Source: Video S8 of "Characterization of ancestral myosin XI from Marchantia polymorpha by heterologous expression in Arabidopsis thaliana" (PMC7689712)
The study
The authors take the single myosin XI gene of the liverwort Marchantia polymorpha, measure the properties of its protein, and express it in Arabidopsis cells and plants to test what it can do there.

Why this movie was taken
It looks at the liverwort protein in living epidermal cells of the leaf stalk (petiole). The plants are Arabidopsis quadruple mutants lacking myosins XI-1, XI-2, XI-K and XI-I, carrying full-length Marchantia myosin XI fused to GFP under the Arabidopsis myosin XI-2 promoter. Green is the GFP-tagged myosin; there is no other marker. Single panel, spinning-disk confocal, one image every 0.5 s, 31 frames. The scale bar has no printed value; it is 10 µm in the paper's matching still image.

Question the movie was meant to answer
Where is the GFP-tagged liverwort myosin in these cells, and does its signal change position over time, and if so how?

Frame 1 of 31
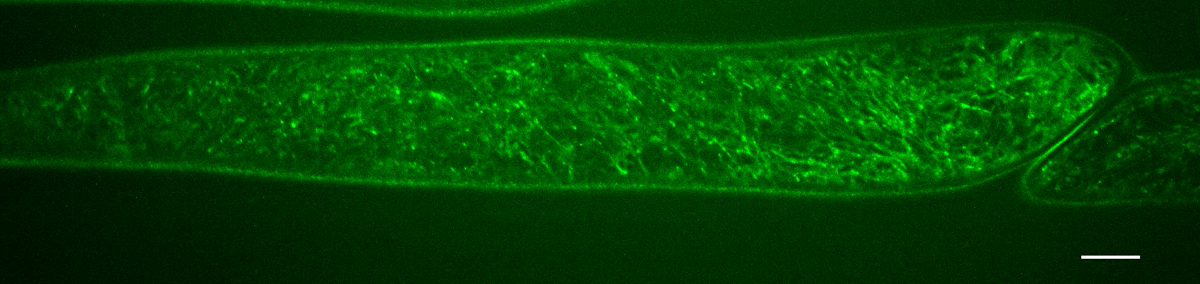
The liverwort myosin XI is spread through the thin cytoplasm of a long petiole epidermal cell, partly gathered into dots and short strands. From other work, plant myosin XI is a two-headed motor: its heads use ATP to walk along actin, its necks act as lever arms, and its tails bind organelles or vesicles. Many such motors pulling cargo and endoplasmic reticulum drag the surrounding fluid along and produce cytoplasmic streaming. This plant lacks four of its own myosins XI, including major drivers of streaming, so the experiment asks whether the single Marchantia protein can find Arabidopsis actin and travel on it.

Here the myosin-GFP forms bright puncta and many short linear streaks over a diffuse background. Near the tapered end of the cell, streaks run side by side obliquely or join into a loose mesh, as expected if motors decorate actin filaments or bundles, although actin is unlabelled. The puncta are probably motors clustered on vesicles or other small cargo, but could be aggregates; the haze may be unbound myosin plus out-of-focus light. Darker gaps are probably organelles or vacuole excluding the protein. The faint cell outline could be peripheral cytoplasm or wall autofluorescence. One frame cannot show whether any of this myosin is moving.

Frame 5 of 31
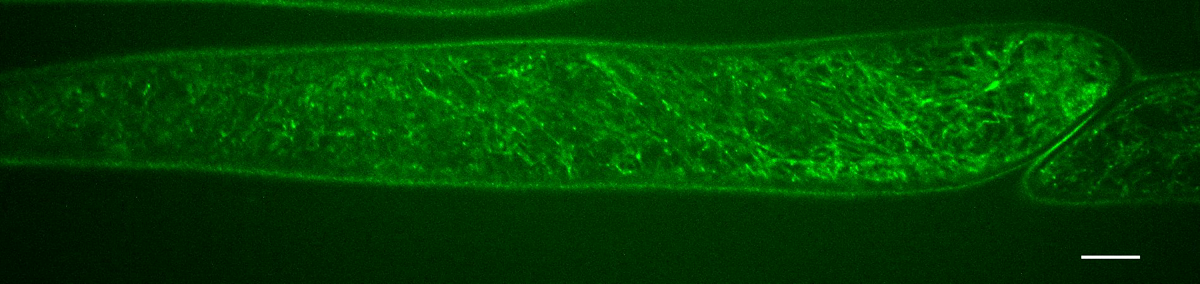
The liverwort myosin is redistributing within seconds through a cytoplasm whose overall layout holds. Over about 2 s the cell outline and the oblique grain of the streaks stay put, while many individual dots and short strands shift, bend or vanish between half-second images.

The clearest case lies near the tapered end. Myosin-GFP first lines a long oblique strand, then breaks into beads, and then gathers into one compact bright patch. Its brightest part shifts away from the cell tip, at very roughly 3 µm/s if it is the same material, and pauses in the last half second. Directed movement along a lasting line fits motors walking on an actin bundle with attached membrane. The pile-up is probably cargo or endoplasmic reticulum bunching where tracks meet.

Streaming driven by other motors could also carry the protein, and material entering the focal plane could mimic gathering. The bending short strands look more like flexible membrane or loose filaments than fixed bundles.

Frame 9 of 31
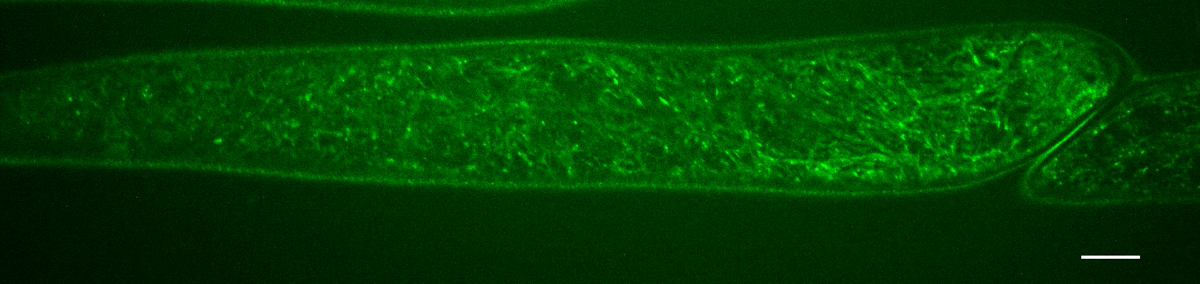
The myosin-rich patch near the tapered end does not stay together: after holding nearly still for about half a second, it splits and its parts go separate ways. One part runs toward the nearer side of the cell, roughly 4 µm in 1.5 s, and ends up stretched along a thin strand that was already faintly visible there. The other dims and creeps about 2.4 µm further from the cell tip along the original oblique line, at roughly half that speed. Neighbouring material parting like this is hard to explain by uniform bulk flow. It suggests that motor-bound membrane or cargo reached a junction and part of it switched tracks while the rest kept to the old one, though focal drift could contribute.

This dispersal weakens the idea that the patch was a fixed aggregate. About 3 µm/s fits the range for plant myosins XI (Arabidopsis myosin XI-2 slides actin at 2.4 to 5.2 µm/s in vitro, PMC8873201), but does not prove that the Marchantia motor itself is pulling.

Close by, a sharply bent strand keeps its outer limb while its longer arm breaks into pieces, probably a membrane tubule or loose filament anchored at one place.

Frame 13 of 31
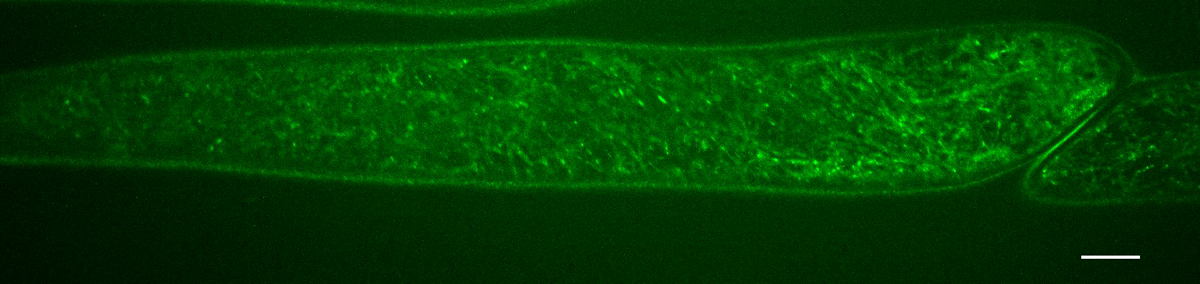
The liverwort myosin is moving along some tracks while staying put on others a few micrometres away. Near the tapered end, the bright part of a short oblique streak, probably the piece that split off earlier, slides up its strand toward the nearer cell side at roughly 3 µm/s for about a second. It then fades into a hazy junction, and its strand follows by the end. The other piece goes on creeping along the oblique band away from the cell tip, about 2.4 µm over the 2 s. Deeper in the cell, another bright spot drifts along a thin strand toward the tip at about 2 µm/s, slows, then gives way to a broad, soft patch, either spreading membrane or material shifting focus.

A short rod nearby barely moves for the whole 2 s, while the oblique band persists and becomes more continuous, probably a thick actin bundle with associated vesicles or endoplasmic reticulum. Differing directions and speeds argue further against one uniform flow. The stationary rod could be tethered cargo or paused motors. Myosin-GFP alone cannot show which motor does the pulling.

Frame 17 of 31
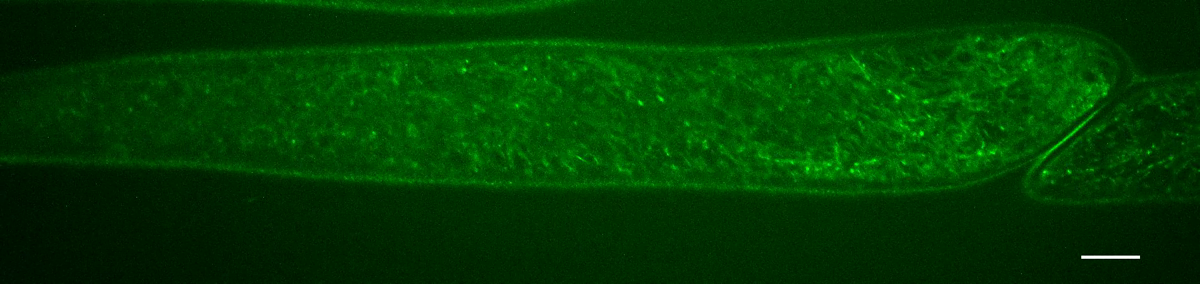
The liverwort myosin again separates into a moving and a held fraction lying only micrometres apart. Near the tapered end, a punctum travels along the persistent oblique band away from the cell tip, covering about 2.5 µm over the last second, the same direction that the earlier fragment took on this band. Repeated one-way travel is what an actin bundle of uniform polarity would give. A short rod just ahead forms out of dots and then barely moves. Deeper in the same area, another punctum holds its place for the full 2 s while the strand joining it to a neighbouring patch fills in and then fades. This spot is probably cargo or membrane anchored where tracks meet, though a small aggregate would also look still.

The earlier stationary rod shortens to a dot and is gone by the end. Near the cell side, a curved strand appears, fades and returns as a forked pair, probably a flexible tubule or loose filament swinging through focus.

Across the whole cell the puncta lose about a fifth of their contrast in these 2 s while the haze falls only a few percent. This could be myosin leaving its cargo, but the outlines of this cell and its neighbours are all drawing in together, so the focal plane is probably sliding toward the cells' surface.

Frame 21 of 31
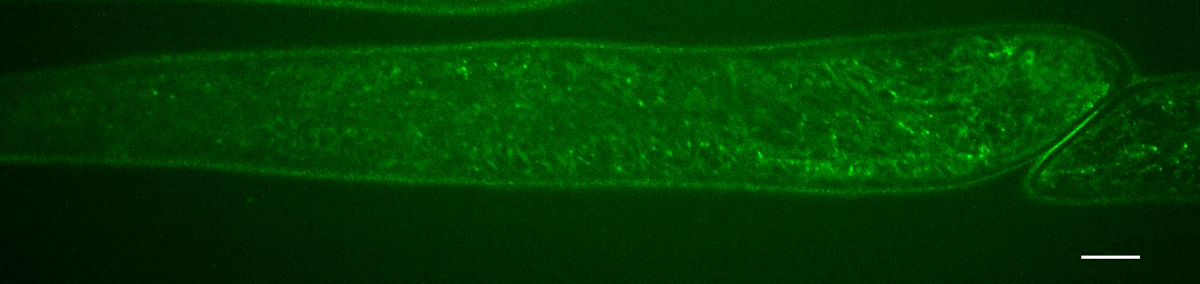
The liverwort myosin is mostly held in place over these 2 s, and tracks near the tapered end fill and empty with little net transport. The short rod on the oblique band stays put for about 1.5 s more, then dims and shifts just under 1 µm away from the tip. The punctum that looked anchored creeps roughly 1 µm toward the tip in the first second, then stops, so its earlier hold was a loose tether or pause rather than rigid anchoring.

Between that punctum and its neighbouring patch, a thin strand fills again with myosin-GFP. Toward one cell side, a long strand breaks into faint beads, while a parallel one brightens, fades and returns along the same line. Return to the same line suggests a persistent track, probably actin with associated membrane, occupied intermittently, though small focus changes could produce similar flicker. Motors may be bound here but stalled against tethered cargo; the GFP signal cannot distinguish that from passive attachment to membrane.

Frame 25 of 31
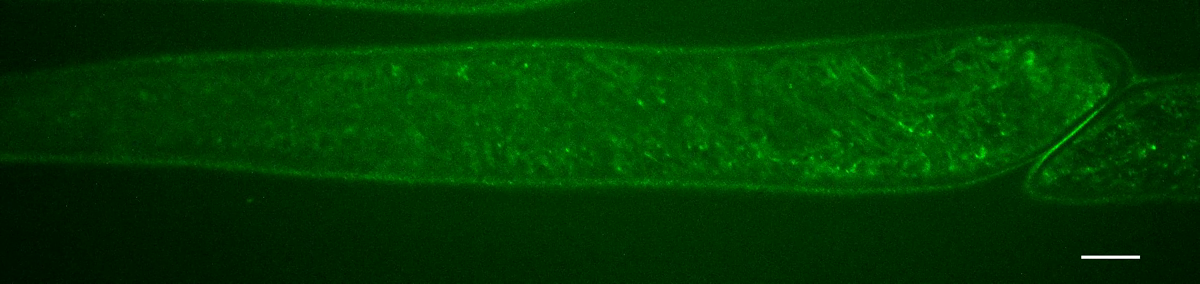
The liverwort myosin holds most of its bright sites in place, but one streak breaks into a long, sustained run. Where the short rod had sat near the tapered end, an elongated bright streak, probably including the rod's released material, moves along the oblique strand toward one cell side and away from the tip. It covers about 5 µm in the last 1.5 s, around 3 µm/s, and quickens on the way. A steady run over successive images along a line that was already lit fits motors on an actin bundle better than a chance flicker, although progressive filling of the strand cannot be excluded.

Elsewhere, a punctum jumps about 1.5 µm toward a neighbouring open patch in half a second and stops against it, while the patch becomes compact. This is a different spot from the loosely tethered punctum that crept earlier, which now barely moves. Tethered membrane may have been reeled in to a junction. Closer to the cell middle, two beads about 2 µm apart keep their positions for the full 2 s. The line between them fills with myosin-GFP and then thins, which supports uneven loading of a lasting track. Toward one cell side, a bright cluster loosens into pieces and fades, while a rounded patch beside it persists.

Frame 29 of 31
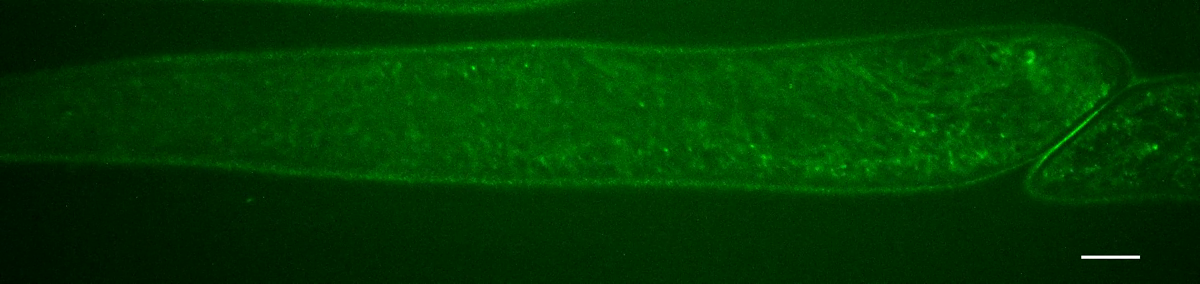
The liverwort myosin's long run ends and a long-held pair of sites is lost. The bright streak that had been running away from the tip slows, its leading end advancing only about 1 µm in the first half second. It comes up against a patch already present near the cell side and fades there within another second. This could be cargo arriving at a junction and dispersing, or leaving the focal plane.

The two beads about 2 µm apart, held since the previous interval, stay put for another second. The bead nearer the tip then drops to well under half its signal, and half a second later the other one does too. Fainter spots that were already present just tipward of the pair brighten slightly as this happens. Cargo stepping along the line would fit, but two sites unloading in turn beside spots that flicker in place explains it equally well, so this is not clear movement. Between these strands, a short rod holds for most of the 2 s before blending into a faint line, so holding and release still coexist.

Puncta contrast over the cell is now under half its starting value. The cell outlines are still drawing in, so much of this loss is probably focus, and disappearance of a single spot is weak evidence that myosin let go.

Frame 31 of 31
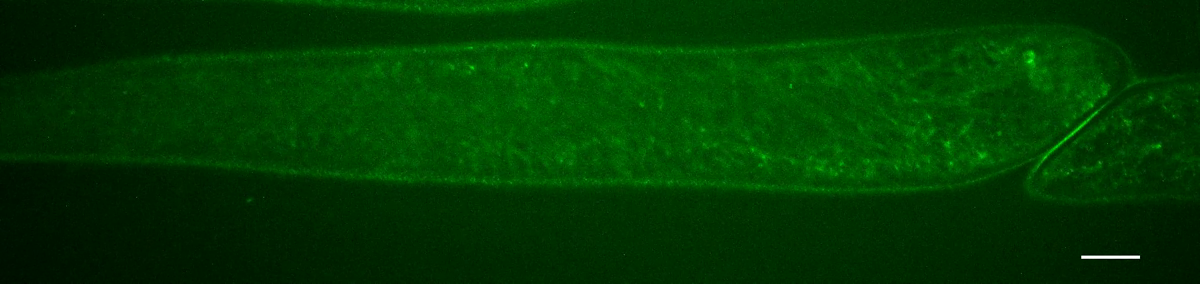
In this last second, the liverwort myosin is still partly held and partly redistributing. Near the tapered end, a strand running across the cell loses its continuous myosin-GFP: its rod dims, then leaves a dot at one end, while a compact patch brightens about 3 µm away along the same line. This may be membrane or cargo drawn toward a junction, though unloading at one site and loading at another would look similar. Two neighbouring puncta vanish within half a second as a short rod brightens 2 to 3 µm closer to the tip, too large a change to link with confidence.

A patch nearby and a rounded, two-lobed body closer to the tip stay put, while a lone punctum creeps only about 0.6 µm away from the tip. The movie therefore supports a dynamic myosin in puncta and strands, with short runs of a few µm/s and frequent pauses. Puncta end with about 40% of their starting contrast over a persistent haze, but all the cell outlines have drawn in, so a sliding focal plane explains this at least as well as myosin detaching. The movie cannot prove that the Marchantia motor drives the runs without an actin marker or a motor-dead control.

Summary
Plant myosins XI walk along actin and pull membrane or other cargo. Here the liverwort motor stands in for four missing Arabidopsis ones. At 0 s, myosin-GFP lies in puncta, short streaks and diffuse cytoplasm, with oblique strands near the tapered end. By about 2 s, one strand's signal has gathered into a patch, which then splits: by 4 s one part has run about 4 µm along an existing strand at roughly 3 µm/s, while the other creeps along the original oblique band at half that speed. Around 4–8 s, moving puncta pass within micrometres of nearly still ones. From 8 to 10 s holding dominates. From about 10 to 12 s a streak, probably including a rod held until then, runs about 5 µm away from the tip at around 3 µm/s, and by 13 s it has stopped and faded. Two held beads fade in turn at 13–14 s without clear movement. Over the 15 s, puncta and streaks lose about 60% of their contrast, near the tapered end as well as in the middle and far parts, while the haze falls by only about 15%. The outlines of this cell and its neighbours draw in together, so a sliding focal plane probably causes much of that loss. The probable mechanism is intermittent transport along actin, interrupted by tethering or stalling, but actin and cargo are unlabelled.

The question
Partly answered. Myosin-GFP is in the cytoplasm as puncta, short rods and strands over a diffuse background, clearest in frame 1. Its signal does change position: the patch gathers and splits in frames 1–9, spots slide along strands in frames 9–17, and a sustained run follows in frames 22–26. Many sites stay still for seconds, so movement is stop-and-go. Speeds range from about 1 to 4 µm/s, assuming the same spot is followed across half-second gaps. In Arabidopsis leaf cells a tagged native myosin, XI-K, sits mostly on bead-like vesicles moving along linear tracks (PMC3432474), so the puncta here are probably similar cargo. The movie does not identify the cargo, show that the tracks are actin, or prove that the Marchantia motor does the pulling. Passive carriage, remaining native myosins and focus changes are still possible.

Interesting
First, travel is one-way on a given line but differs between lines. The oblique band carries at least two spots several seconds apart, both away from the tip, while a strand a few micrometres away carries one toward the tip. This suggests bundles of uniform polarity, laid in different directions. Confidence is moderate for the behaviour, low for the cause. Faster imaging with an actin marker, plus a motor-dead version, would test it.

Second, some strands lose and regain myosin along the same line, and a site that held for about two seconds seems to release a fast run. This could mean lasting tracks loaded in bursts, with motors working against tethers. Confidence is low to moderate, since focus changes would flicker similarly. Two-colour imaging of actin and endoplasmic reticulum in thin z-stacks would separate these.

Third, puncta fade far more than haze. Myosin might be leaving its cargo, perhaps after a stress response to illumination. However, the cell narrows by about 1.5 µm and the gaps to its neighbours widen, as expected if the optical section rises toward the cells' surface; turgor loss could also narrow cells, though all doing so evenly within 15 s is less likely. In a companion movie of the same fusion whose outline stays steady, contrast falls only about 30% over as many frames. Confidence that myosin detaches is therefore low. Focus tracking, lower light and a free fluorescent reference would test it.

